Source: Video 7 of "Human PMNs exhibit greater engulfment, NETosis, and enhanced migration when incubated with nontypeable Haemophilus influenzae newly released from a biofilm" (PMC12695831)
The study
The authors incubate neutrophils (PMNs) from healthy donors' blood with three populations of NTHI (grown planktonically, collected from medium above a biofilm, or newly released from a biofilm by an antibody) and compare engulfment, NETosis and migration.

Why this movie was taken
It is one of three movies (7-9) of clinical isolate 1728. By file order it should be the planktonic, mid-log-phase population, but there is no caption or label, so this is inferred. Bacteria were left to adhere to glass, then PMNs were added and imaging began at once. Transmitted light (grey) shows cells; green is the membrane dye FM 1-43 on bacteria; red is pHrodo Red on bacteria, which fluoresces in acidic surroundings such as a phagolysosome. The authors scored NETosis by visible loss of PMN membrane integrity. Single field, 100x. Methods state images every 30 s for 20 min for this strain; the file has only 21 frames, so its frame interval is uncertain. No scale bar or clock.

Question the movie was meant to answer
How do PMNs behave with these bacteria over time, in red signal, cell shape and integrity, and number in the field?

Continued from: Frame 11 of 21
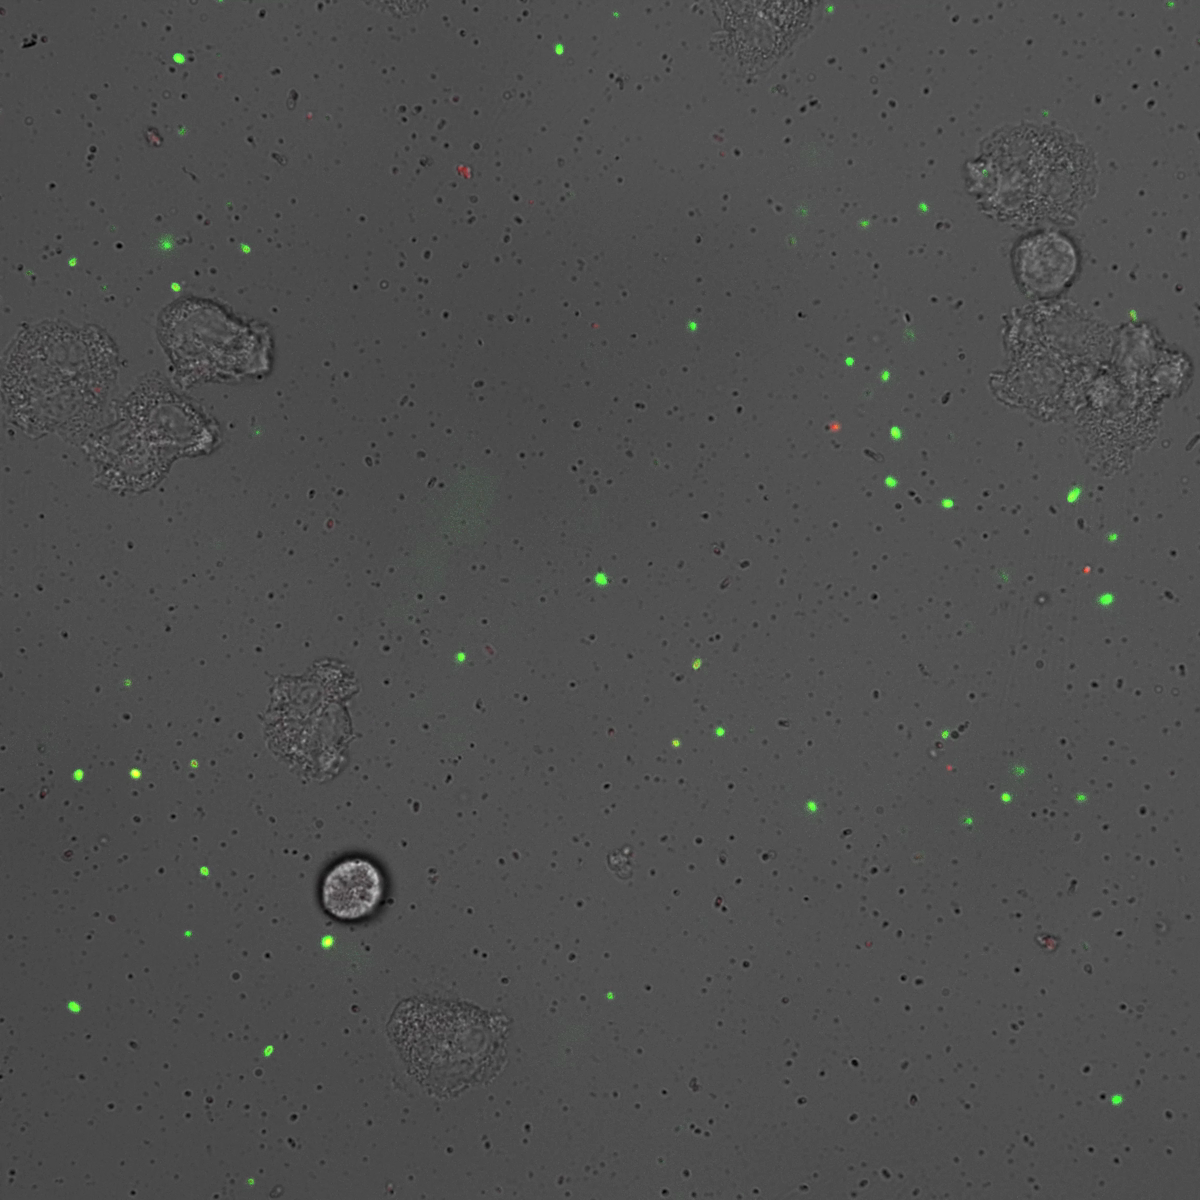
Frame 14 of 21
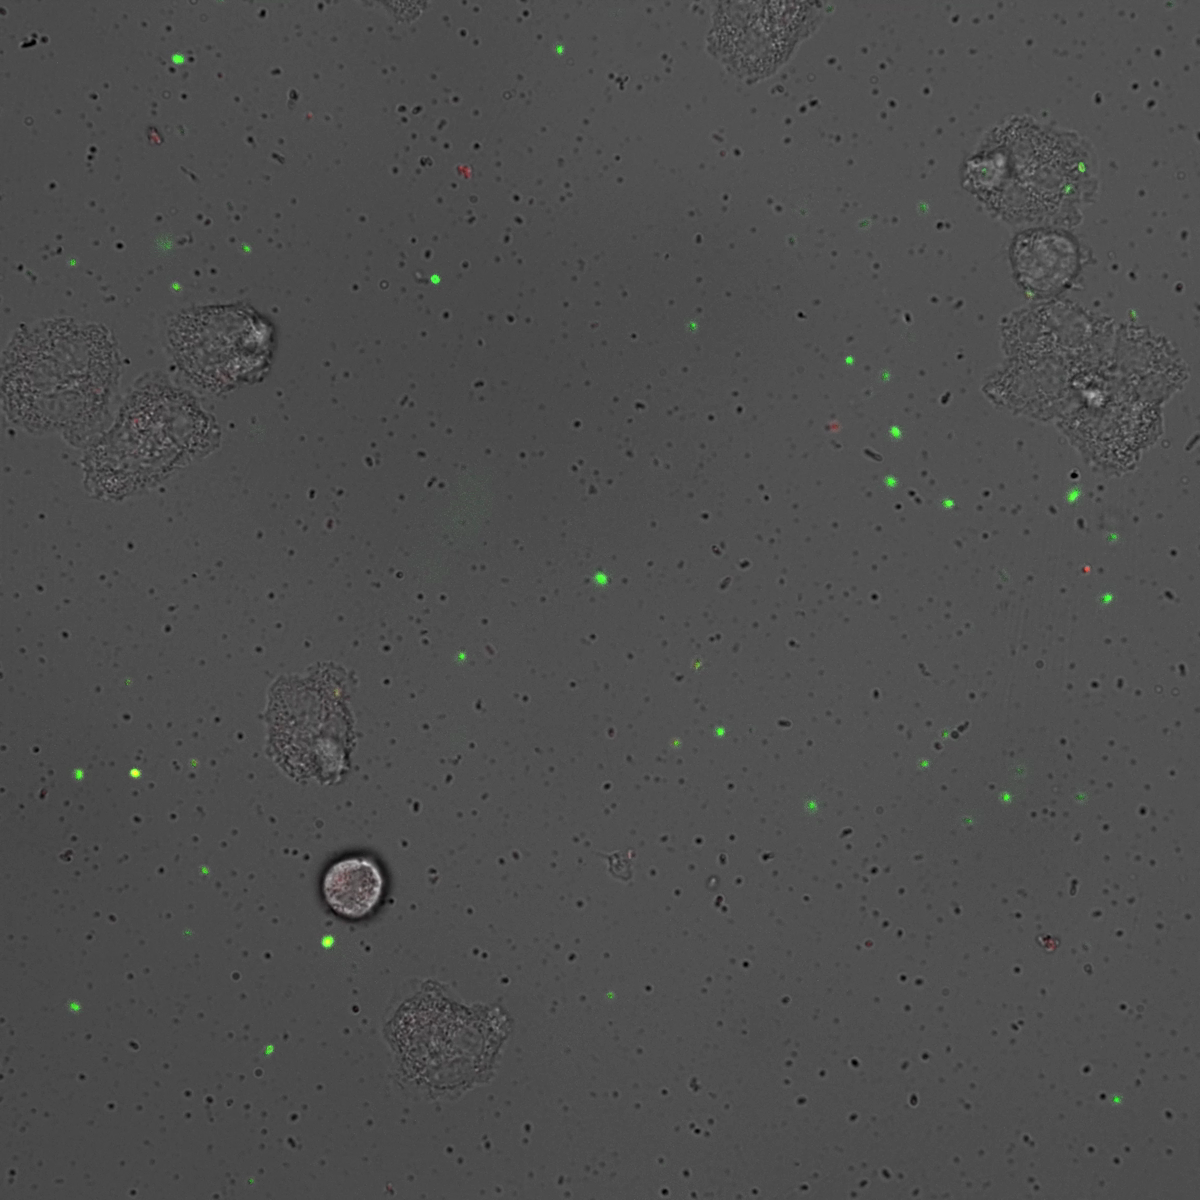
The flat neutrophils keep remodelling their edges without travelling, and pHrodo signal is now appearing and spreading inside several cells. In the right-hand group, thick mounds formed, changed place and flattened within single frames, and the thinned lower end filled out again. The lower of the two upper-left cells lost its ruffle, while its neighbour's gathered into a compact mound. Such turnover suggests live, actin-driven ruffling without stable polarity; no cell shows clear lysis and none has arrived or left.

The rounded lower cell gained a diffuse, speckled pHrodo tint that deepened frame by frame, with weaker specks in some flat cells. Most free pHrodo-labelled bacteria dimmed meanwhile, so a general gain in signal is unlikely. Acidifying compartments could explain it, but so could shed dye, autofluorescence or a focal plane rising into the cells; the rounded cell's neighbouring bacterium remains outside.

Two FM 1-43-labelled spots sharpened over about two frames within the upper-right cell, close to where the bacterium it drew inward had disappeared. The upper spot may be that bacterium returning to focus; new bacteria settling on top of the cell is the alternative. A small dual-labelled spot also appeared near the middle cell's upper edge, about half a cell width from the place where its original bacterium was lost; whether it is the same one is unknown. Widespread dimming of untouched bacteria fits bleaching, focal drift or both.

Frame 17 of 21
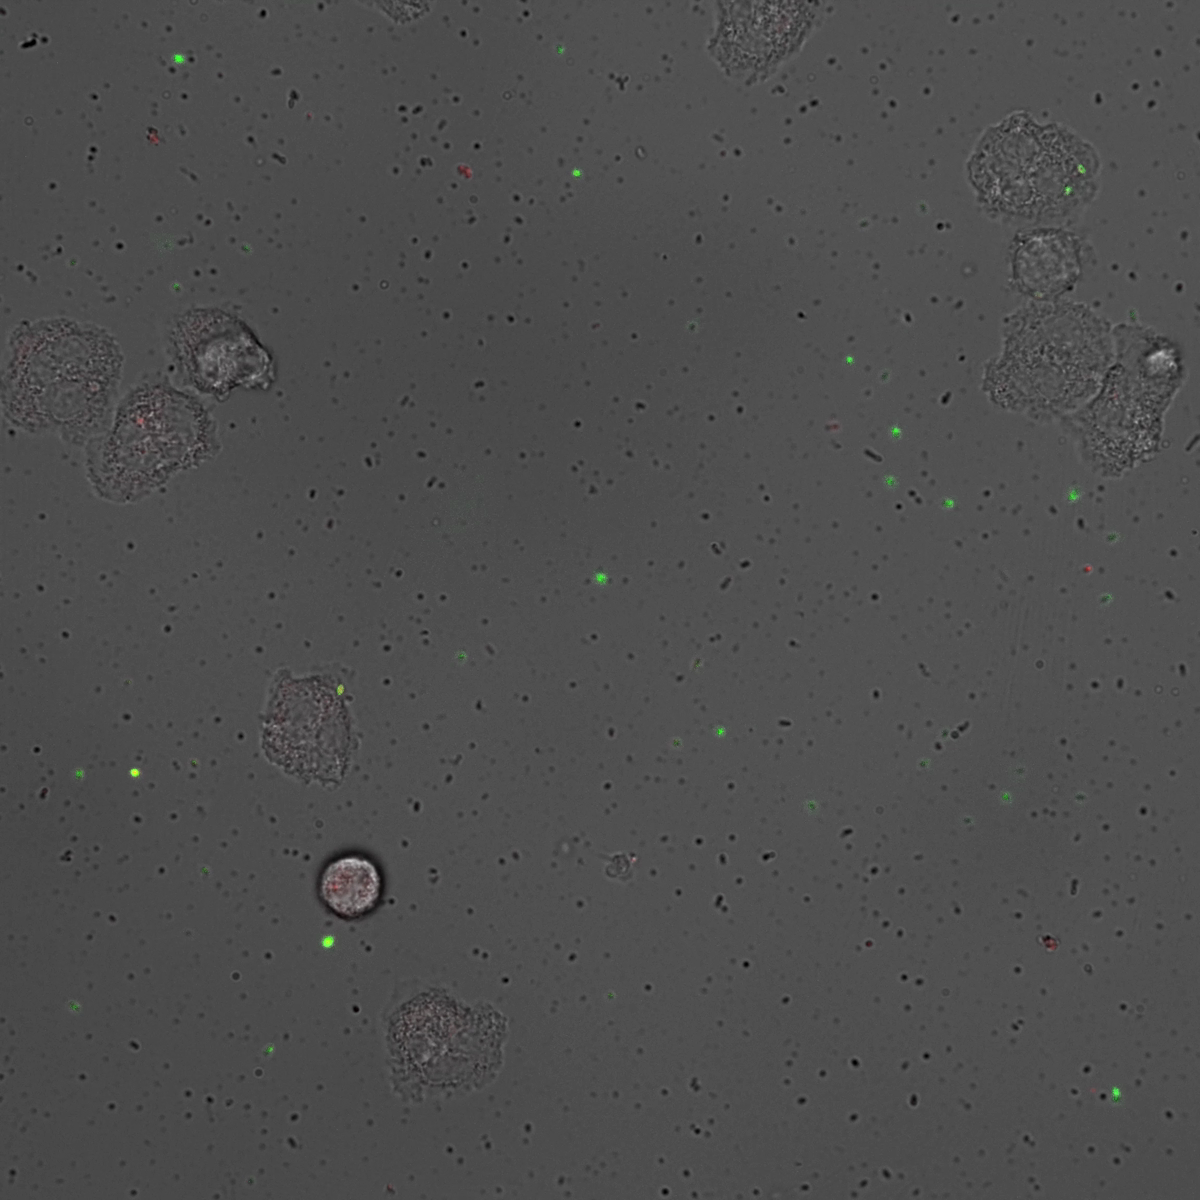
Several neutrophils are now building up internal pHrodo signal, which strengthens the case for acidifying compartments. In the lower of the two upper-left cells, sparse specks brightened and gathered into a cluster over successive frames. The rounded lower cell's tint also deepened while it stayed a dome, and fainter specks dot other flat cells. Most free pHrodo-labelled bacteria faded instead. In the leftmost cell, the bacterium it covered on landing now lies in a rounded body, as it might within a vacuole, which makes it a candidate phagosome. Elsewhere the specks could be digested bacteria or dye taken up in small vesicles.

The spot at the middle cell's edge gained mainly FM 1-43 signal and stayed marginal, which suggests refocusing or exposure rather than acidification. The two bacteria within the upper-right cell's outline faded and then returned, so vanishing FM 1-43 alone is poor evidence of engulfment.

The small cell below that one has lost relief gradually but has not widened, so it is not spreading as the others did; nine of eleven are spread. It could be a poorly activated neutrophil or another leukocyte. Mounds elsewhere keep forming and collapsing within single frames, probably actin-driven ruffling. No cell shows clear lysis or net travel, and the count is unchanged.

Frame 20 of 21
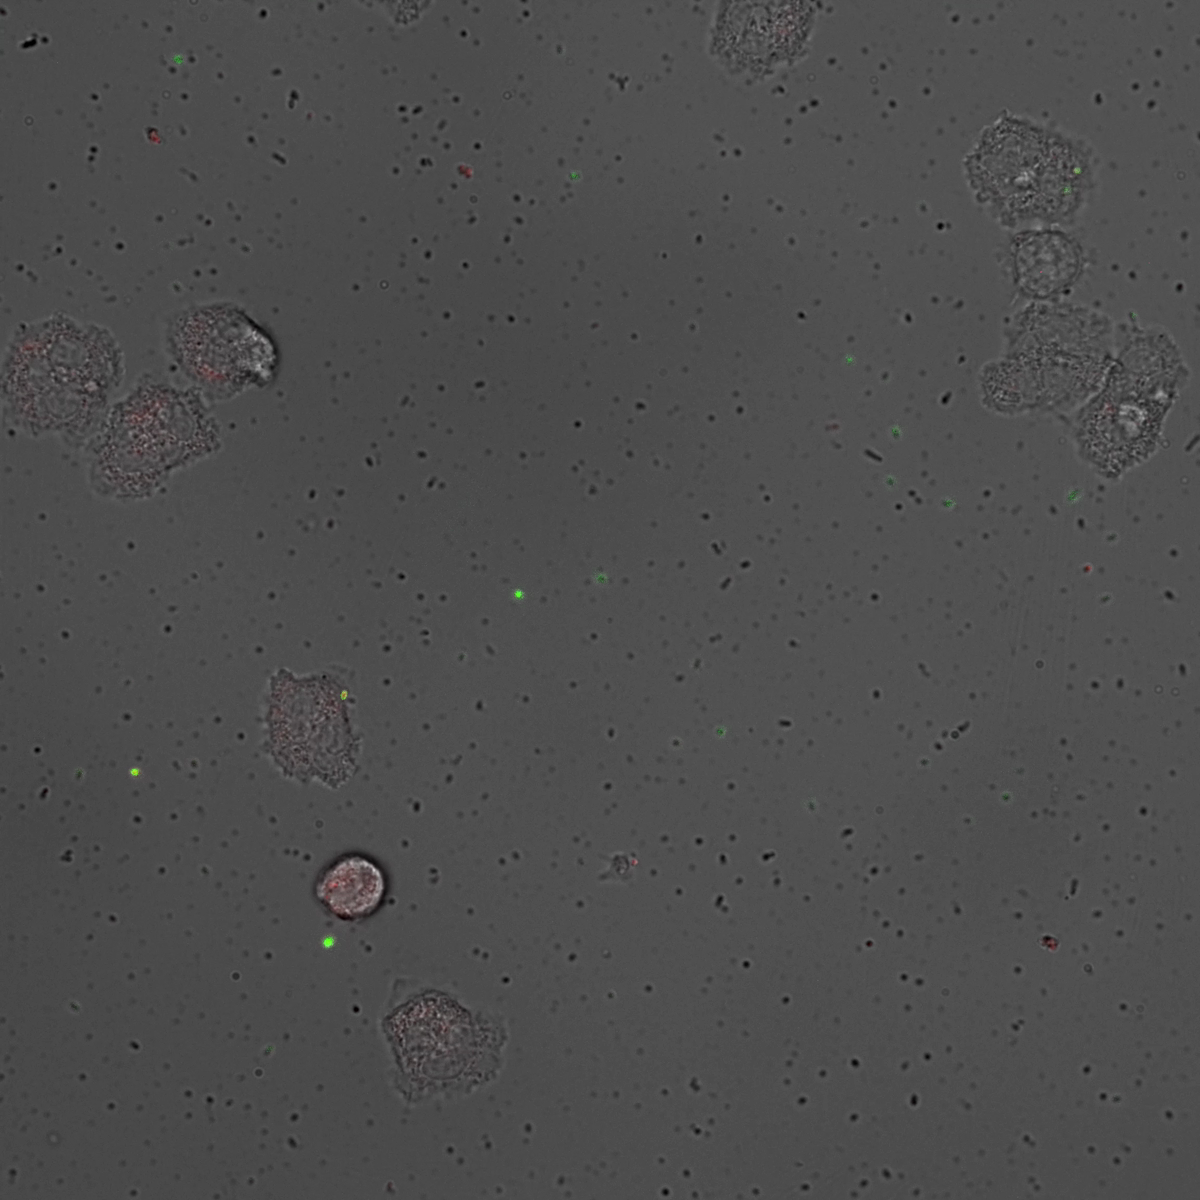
Acidified material is probably accumulating in more neutrophils, but unevenly. The upper cell of the upper-left group had only sparse pHrodo specks when its mound briefly flattened; patches then built up on the side opposite a re-formed edge ruffle, so simple uncovering is a poor explanation. The leftmost cell and the lowest cell gained specks, the lower upper-left cell's cluster spread wider, and the cell at the top edge shows a small patch. Most free pHrodo-labelled bacteria faded meanwhile, which argues against a uniform gain. The right-hand group stayed nearly dark, but cells on that side also read darker for pHrodo in companion recordings, so uneven detection across the field may exaggerate the difference. Phagosomes or vesicles holding shed dye both remain possible.

The rounded cell became slightly oval and put out a small bulge, suggesting active cortical contraction rather than spreading. In the right-hand group, the tall mound collapsed and the flat neighbour's edge indented, so remodelling continues. The middle cell's bacterium remains marginal, and another bacterium landed, shifted and stuck on bare glass. FM 1-43 dimmed broadly, probably through bleaching, perhaps with some loss of focus. All eleven neutrophils remain, without clear lysis or net travel.

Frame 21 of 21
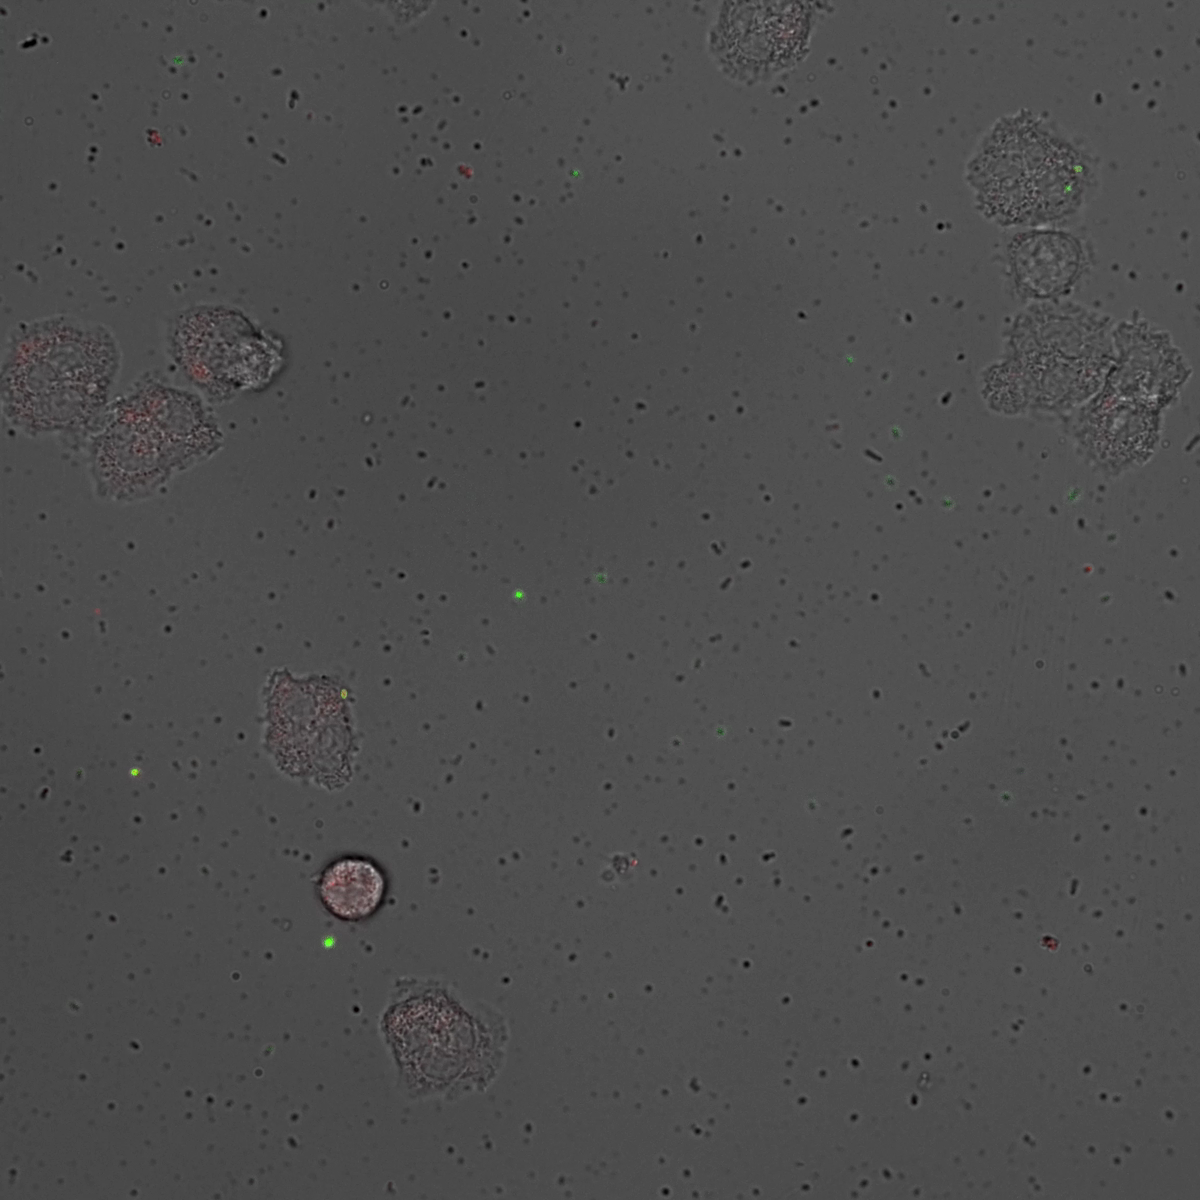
The neutrophils end the movie adherent, still remodelling their edges, and probably holding acidified material. In the upper cell of the upper-left group, the ruffle spread outward and lost height, while the pHrodo patch stayed on the opposite side. The rounded cell withdrew most of its small bulge and became nearly circular again, so that bulge was transient. In the right-hand group, the lower cell lost its raised centre and another cell's side lobe narrowed, fitting continued cycles of actin assembly and contraction.

In the leftmost, middle and lower upper-left cells, pHrodo specks lie around smooth, clearer areas that are probably nuclear lobes. This fits cytoplasmic vesicles or phagosomes, although the specks cannot be traced to bacteria that were seen going in. Without a DNA stain, early nuclear swelling cannot be excluded.

Overall, early numbers rose mainly by settling and then held. Nine cells spread, and several gradually gained uneven pHrodo signal, without clear lysis or net travel. Few labelled bacteria still show FM 1-43, so uptake cannot be counted from that dye. In transmitted light, nearly all bacterium-sized bodies on bare glass are still in place, so the cells removed little beyond what they covered.

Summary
Neutrophils meeting surface-bound bacteria must adhere, rearrange their actin cortex and enclose their targets in phagosomes, which may then acidify. Here they did the first two strongly, the last ambiguously. Times are frame numbers; frame 21 is 10 min after frame 1 at 30 s per frame, or 20 min if the movie spans the full run.

In frames 1-3, focused neutrophils rose from five to ten, mainly by settling, with brief protrusions. From frame 5, they spread one by one. A thin skirt appeared first in several cells before the dome sank, probably through integrin adhesion and actin assembly. Seven of eleven were flat by frame 8 and nine by 11; one stayed a tall dome and a small one never widened. From frame 11, flat cells built and collapsed ruffles without travelling, so most were probably alive. One bacterium was drawn inside the upper-right cell's outline (7-9) and lost its signal by 10. From about frame 12-14, pHrodo appeared inside some cells and increased unevenly to frame 21, probably reporting acidic compartments. No lysis was clear.

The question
The movie answers this partly. Number is fairly clear: eleven neutrophils remain from frame 8 to 21, plus the rim of a twelfth that spread into view at the top edge from frame 7. The early rise was mainly settling. Shape is clear: compact domes (1, 3) became broad sheets (11, 17, 21), with two exceptions.

Internal pHrodo signal rose in several cells (14-21). It cannot be traced to bacteria seen going in, so shed dye or autofluorescence remains possible, and a slow focal drift may contribute. Only about one in twenty bacterium-sized bodies on the glass was labelled, so unlabelled uptake would be missed. Integrity is unresolved: ruffling argues against lysis in remodelling cells, but the authors might score flat, ragged cells as NETosis, and no DNA or permeability dye tests this. Planktonic identity is inferred. Movies 8 and 9 also show spreading and late internal pHrodo, but with many more labelled bacteria, so a fair comparison needs counts per bacterium.

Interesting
Internal pHrodo rises sooner than expected for young neutrophil phagosomes, which stayed alkaline for 20-30 min after engulfing Candida in other work [PMC4401748, PMC6405516]. The signal might come from vesicles with shed dye, or from phagosomes with a weak oxidative burst. Spreading does not predict it: the unspread dome has the strongest signal (21). The dark right-hand group is weaker evidence, because that side of the field also reads darker in movies 1, 8 and 9. Confidence is moderate for the rise, low for the cause. Bafilomycin, an oxidase inhibitor, unlabelled bacteria and flat-field correction would help.

Cells spread in place instead of crawling (5-21). The glass or adherent bacterial material could provoke frustrated phagocytosis, or strong adhesion could block polarization. Confidence is high for the behaviour, low for the cause. Bacteria-free and albumin-coated glass, plus integrin blockade, would test it.

Contact had mixed outcomes. The upper cell of the upper-left group moved off its bacterium (11), and the rounded cell never took the one beside it (21). The upper-right cell drew one inward (7-9), and the leftmost cell's covered bacterium came to lie in a rounded body (15-21). The middle cell's first bacterium disappeared by 9; the one at its edge later (14-21) may be another. Differences in opsonization or in bacterial attachment could explain this. Confidence is moderate for the events, low for engulfment. Serum or antibody opsonization, with inside-outside staining and z-stacks, would test it.

